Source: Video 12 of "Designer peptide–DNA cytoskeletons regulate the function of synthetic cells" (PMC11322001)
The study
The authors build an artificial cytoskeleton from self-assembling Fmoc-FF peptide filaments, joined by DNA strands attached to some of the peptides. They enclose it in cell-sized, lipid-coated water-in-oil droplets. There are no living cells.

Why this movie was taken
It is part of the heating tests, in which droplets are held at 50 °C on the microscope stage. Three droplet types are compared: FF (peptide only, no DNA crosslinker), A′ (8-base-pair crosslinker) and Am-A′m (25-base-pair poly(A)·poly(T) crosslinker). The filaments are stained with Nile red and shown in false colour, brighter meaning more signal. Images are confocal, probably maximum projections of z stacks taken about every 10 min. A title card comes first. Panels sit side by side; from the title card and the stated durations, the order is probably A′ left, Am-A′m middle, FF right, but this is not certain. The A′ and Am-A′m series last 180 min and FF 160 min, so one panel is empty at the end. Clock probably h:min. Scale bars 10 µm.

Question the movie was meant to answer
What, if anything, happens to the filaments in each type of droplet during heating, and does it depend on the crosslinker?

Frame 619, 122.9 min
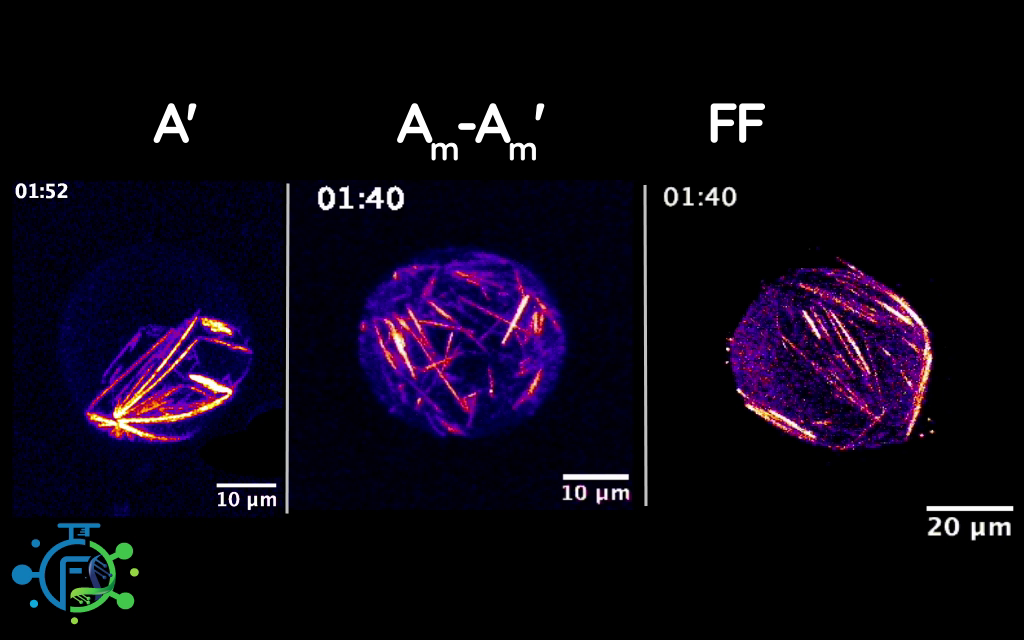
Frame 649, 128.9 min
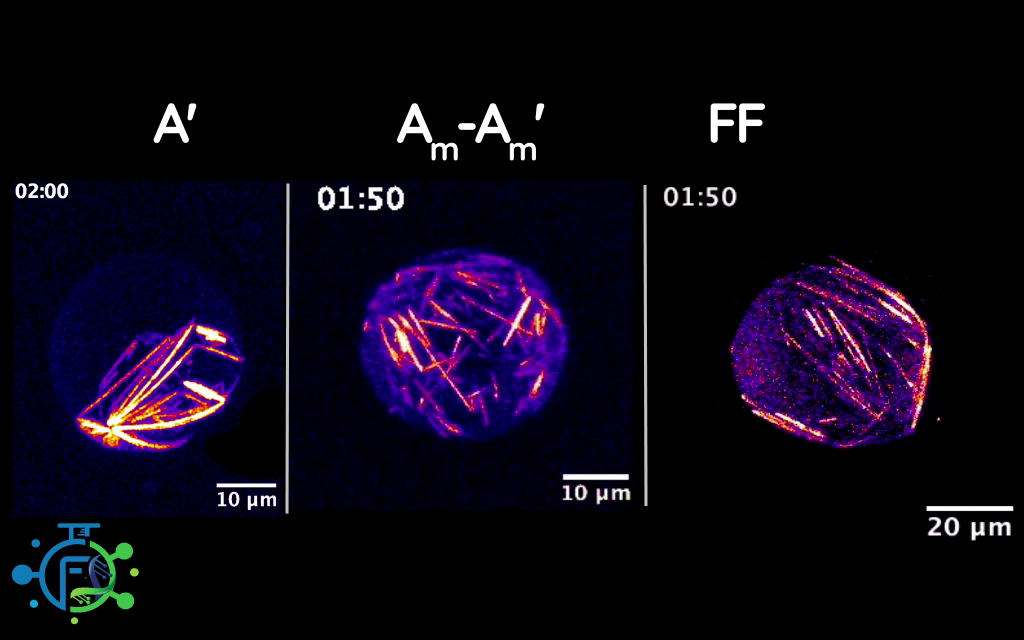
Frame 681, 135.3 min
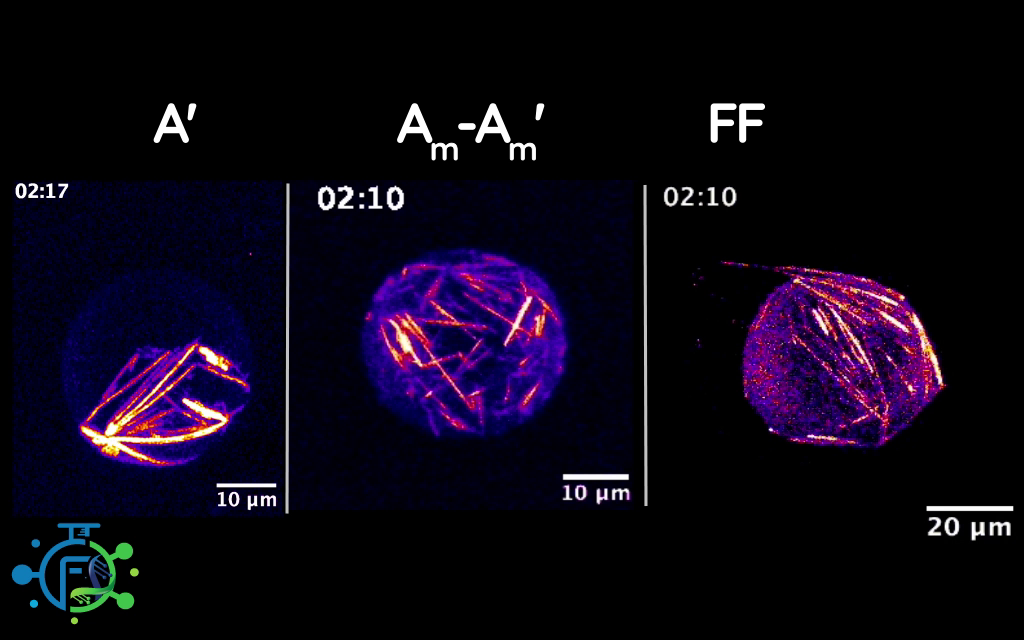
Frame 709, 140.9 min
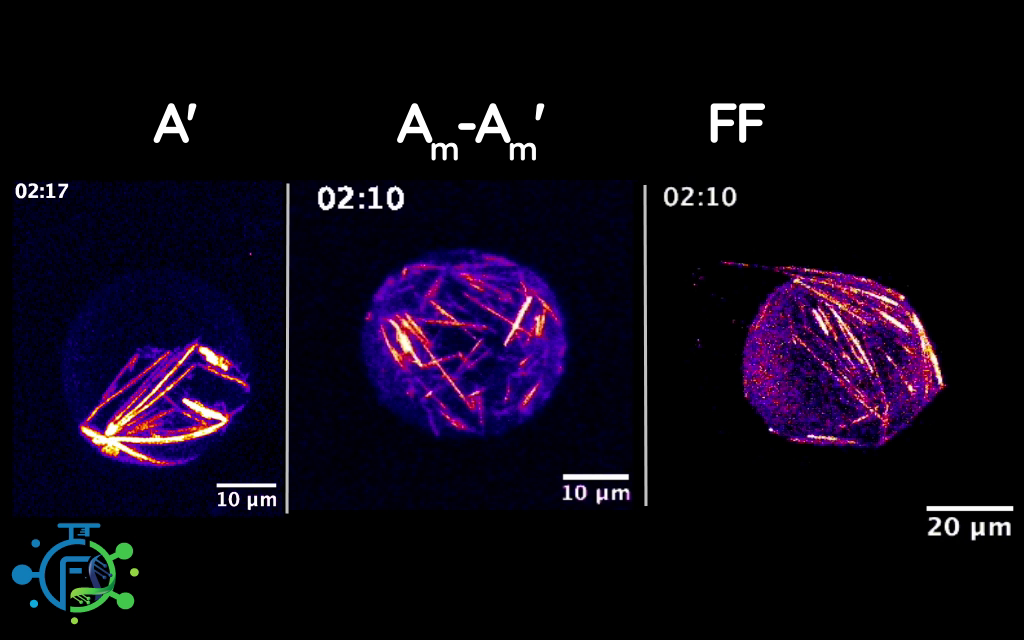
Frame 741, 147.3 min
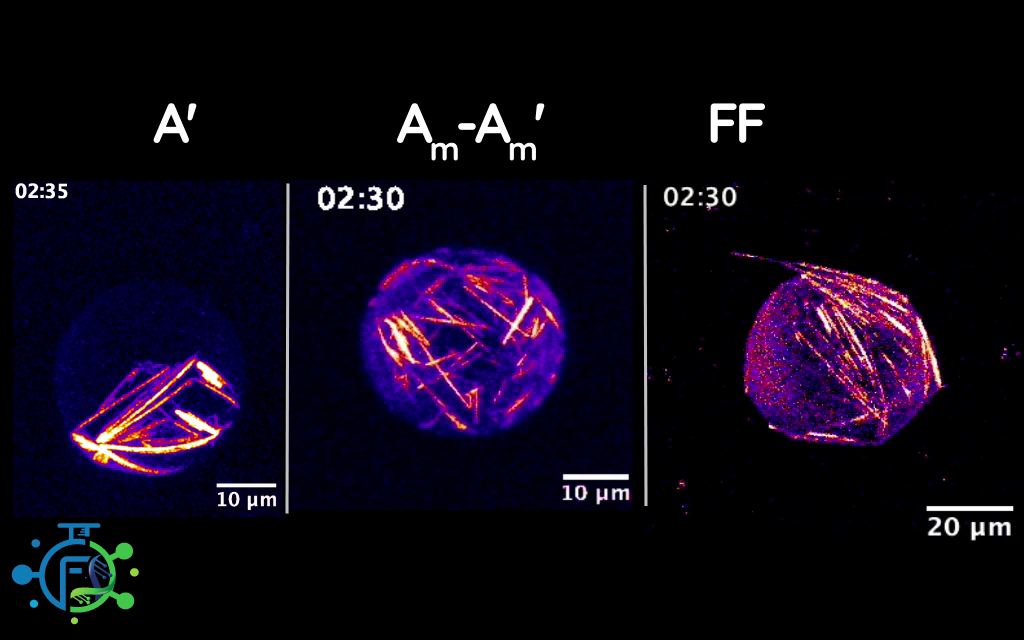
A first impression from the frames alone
A slow FF protrusion is followed by a sudden long one as the facets rearrange. Seen: a bundle tip stands a few micrometres outside the outline from about 1:20 to 1:50. Within one image interval it is replaced by a thin filament reaching about 16 µm beyond, while edge bundles and corners shift and the inner filaments barely turn. Inference: slow loading followed by a jump suggests release of elastic energy, as a bundle held against interfacial tension slips along or through the monolayer. Filament growth, or a filament arriving from outside, could also add length.

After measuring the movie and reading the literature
Peptide filament pokes suddenly from heated droplet
In one heated, uncrosslinked droplet a peptide bundle first sticks out by about 3 micrometres and then, between two pictures about ten minutes apart, a thin filament reaches roughly 14 micrometres outside; the authors already show this droplet and explain such protrusions as bent fibres releasing their bending energy.

The tests that would settle the mechanism cannot be run here: pictures every few seconds, marks along the filament, and droplet volume. What follows separates what is seen from what is inferred.

The FF droplet holds long peptide bundles bent around the inside of a lipid-coated boundary. From about 1:20 a bundle end stands outside the outline, reaching 11-12 px, about 3 um, at 1:40-1:50. In the next image a thin straight filament extends much further; where the mask holds, reach is 57 px at both 2:10 and 2:30, about 13-15 um. The mask broke at the other three late times. Inner filaments barely turn, while the top-edge bundle flattens. One correction: the end is then forked, a blunt bundle beside the thin filament, with a second stub already present one stack earlier. The long filament may not be the bundle that stuck out before.

Video 12 repeats one image at 2:20 and 2:40 and runs about one frame ahead of Video 13. By eye, Video 13 also shows the step between adjacent stacks, although my automatic measurement did not recover it there. 'Sudden' means only within about ten minutes.

All 3 FF droplets in Video 13 protrude. A one-interval step is measured in 2 of 3: this one, and a spike of droplet c going from 1.2 to 6.9 um. The full sequence of slow tip then long filament is clear in only 1 of 3. Small A' droplets also protrude; I saw none in Am-A'm.

Existing bent bundles straightening and sliding out is the best explanation. The side view joins filament to cortex and no free filament is seen beforehand. Against it, the spike in c continues unevenly to 9.4 um, so slow extension is not excluded. Shrinkage is a possible co-driver: c loses about half its projected area, a 29% and b 17% in Video 13, and one Am-A'm droplet keeps its diameter. But Video 12 gives only 6% for this droplet, almost none before the step.

The paper already covers this. Fig. 6e, Supplementary Fig. 42a and Video 13 show this droplet, Fig. 6f plots the late fall in solidity for 13 FF droplets, and the text says protrusion releases fibre-bending energy. Actin bundles protruding from vesicles are the nearest outside case (PMC7680900). Only the step, the fork and the movie fault are unreported, so I score it low.

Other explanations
1) Droplet shrinkage as driver or co-driver (about 35%, compatible with the above). For: S13 projected area falls from 696 to 354 um2 in c, and between 10 and 160 min from 5885 to 4203 px in a and 7515 to 6243 px in b; the one Am-A'm droplet in S12 stays at 172-176 px diameter. Against: for this very droplet S12 gives only about 6% loss (27110 to 25422 px), about 1% of it before the step, and S13 about 8% before it, so most of the loss does not precede the step. Area is a projection, not volume; the control is n = 1 and A' could not be segmented.
2) Filament growth (about 15%). For: the uneven later rise of the spike in c. Against: one large step and equal reach at 2:10 and 2:30 in b.
3) Rotation or depth bringing an existing filament into view (about 10%). For: the droplet turned about 3 degrees and the stack covers a shallow cap. Against: absent in every earlier stack.
4) Outside filament docking (about 5%). Against: none seen outside beforehand; joined to the cortex in side view.
5) Splicing: duplicated image and clock offset are real, but S13 shows the step between adjacent stacks too.

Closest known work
Nearest: PMC11322001 (the source, opened): same droplet, same event, same bending-energy explanation; left as new is only the step between consecutive stacks, the fork and the movie fault. PMC7680900 (opened, passages): fascin-actin bundles in vesicles, where straight bundles protrude at both ends and softer ones bend around the membrane; same contest of bundle stiffness and boundary, but actin in bilayers and no heating. PMC4934920 (not opened, abstract): theory of actin bundling and membrane tubes, growth-driven. PMC9134502 and PMC12095062 (not opened, abstracts): DNA and RNA cytoskeletons in vesicles; no such ejection in the openings shown.

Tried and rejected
Outside docking (none seen beforehand; joined in side view). Pure splicing (S13 shows the step). Automatic reach rejected before 1:40 (specks) and at 2:00, 2:20, 2:40 (broken mask); for droplet b in S13 (step not recovered); for droplet a (26.2 and 48.2 px, then 6.1, 4.5 and 56.5 px: unstable and near the printed label); for the left tip of c (5.8, 9.5, 5.9, 13.1, 6.4 um: unstable). A' diameter failed twice; the first Am-A'm attempt failed after 1:00 and the second is used. S12 scale bar not read.

